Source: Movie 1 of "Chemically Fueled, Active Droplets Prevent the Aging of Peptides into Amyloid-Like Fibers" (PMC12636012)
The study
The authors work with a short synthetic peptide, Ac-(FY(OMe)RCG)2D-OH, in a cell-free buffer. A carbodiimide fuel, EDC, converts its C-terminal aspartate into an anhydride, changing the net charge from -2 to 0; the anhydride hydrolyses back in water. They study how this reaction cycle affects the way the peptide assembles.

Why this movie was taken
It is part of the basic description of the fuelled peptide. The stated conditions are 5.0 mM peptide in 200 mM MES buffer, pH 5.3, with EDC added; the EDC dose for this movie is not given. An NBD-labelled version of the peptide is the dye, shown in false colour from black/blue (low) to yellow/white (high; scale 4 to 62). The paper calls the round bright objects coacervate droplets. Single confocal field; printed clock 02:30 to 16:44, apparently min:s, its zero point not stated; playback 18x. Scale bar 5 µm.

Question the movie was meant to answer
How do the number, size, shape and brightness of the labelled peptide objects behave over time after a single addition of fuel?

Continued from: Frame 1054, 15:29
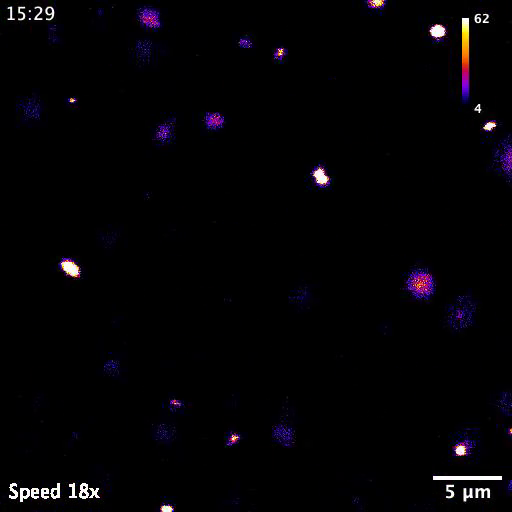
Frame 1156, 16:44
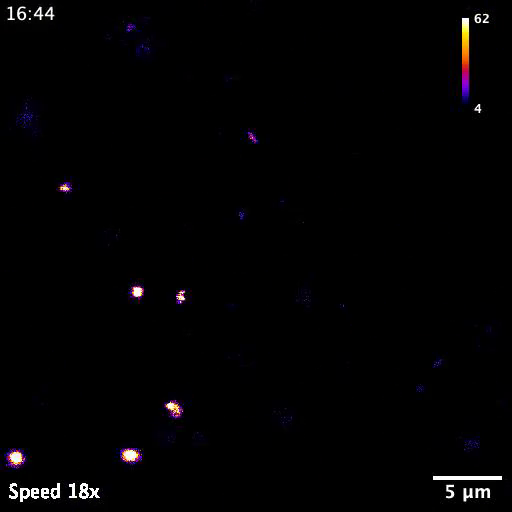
The peptide keeps dissolving but has not fully returned to solution at 16:44. Hydrolysis probably still outpaces what little EDC remains, recharging the aspartates and making the peptide soluble again. The settled droplets are now barely visible patches at their old positions, and by 16:44 only about half a dozen bright bodies remain, mostly 0.6–1.2 µm across. Drift makes the count fluctuate (more are in focus at 15:42), so the decline is clearer than its rate.

Most survivors still reach the top of the scale, consistent with less dense phase rather than a steadily diluted one. Around 15:46–15:55 a free droplet of about 2 µm shows a bright rim and dimmer centre in several views, dipping out of focus between them. The repeat makes a vacuole of dilute phase more likely, as in related droplets that hollow out when fuel runs low (PMC10582082), though no sequence shows it forming. No fusion can be traced.

Overall, droplets accumulated in the imaged plane and coarsened through rare mergers to about 3 µm, then shrank and thinned out. Fuel loss is the likeliest cause, though EDC was not measured here.

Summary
EDC converts the peptide's C-terminal aspartate to an anhydride, removing negative charge; hydrolysis restores it. Less charge probably favours condensation, so the dense phase should last only while activation keeps pace.

By 02:30 the peptide had already formed mostly round bodies of 1–1.5 µm. From about 04:30 droplets accumulated in the imaged plane, and a growing number stayed in place on or near the glass. Well-resolved mergers (07:05–07:34, 07:38–08:00, 10:45–10:53) ended in rounded droplets of about 3 µm, supporting a viscous liquid; the same study's bleaching-recovery experiment also indicates one. Most encounters failed to fuse. Fusion alone cannot make the plane hold both more and larger droplets, so settling or continued condensation must have contributed. Related fuelled droplets also grow by fusion and can settle and fuse at the bottom of their container (PMC9400878).

By about 11:00 unmerged settled droplets were some 5–12% narrower than at 09:05 at equal brightness. After 11:10 the labelled area fell, small settled droplets first, the largest fading from about 12:30. About half a dozen bright bodies remained at 16:44 and almost none at 17:20. Fuel exhaustion is the likely cause, though neither EDC nor anhydride was measured.

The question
The movie answers this largely for the imaged plane. Droplets in focus number about 40 until 04:20, about 80 at 09:35–10:02 and about 17, mostly faint, by 16:41. Labelled area rises from 4% to about 20% of the field, then falls below 1%. Largest diameters rise from about 1.5–2 to 3.1 µm, with one of about 3.5 µm at the edge; late survivors are mostly 0.6–1.2 µm. Shapes are mostly round; elongated or lobed ones reflect mergers, contacts, overlap in depth or motion during scanning. Among droplets of equal size, the brightest become brighter until they saturate the scale and stay so during decay.

Total number and true brightness are less certain, because droplets cross one focal plane, the plane probably shifts (dips near 08:15 and 10:15), and many saturate. The dilute phase is below the displayed range. Nucleation precedes filming, and no unfuelled control is shown.

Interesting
1. Droplets often stay close without fusing, yet round up within roughly 10–30 s once they merge. The slow step may be film drainage or overcoming surface charge or a skin, perhaps disulfide-linked. Moderately sure, since depth overlap mimics contact. In a related system more EDC made the dense phase more viscous and fusion slower (PMC9400878). Test with optical tweezers and fast 3D imaging, varying salt, EDC and reductant.

2. Settled droplets fade to faint patches while small mobile ones still saturate. They may dissolve faster or flatten on glass. Bleaching may add to it but cannot be the whole cause: settled droplets were as bright at 11:05 as at 09:05, and later narrowed as well as dimmed. Test with z-stacks, sparse illumination and passivated glass.

3. Dim centres appear in the two large settled droplets as decay begins (about 11:20–12:30), then in mobile droplets near 2 µm at 14:57 and 15:46–15:55. They may be cores losing activated peptide, as when larger fuelled droplets hollow out as fuel runs low (PMC10582082). In settled droplets, bleached dye replaced slowly from the rim is an alternative. Moderate confidence. Test with 3D imaging, a dilute-phase dye and different EDC doses.

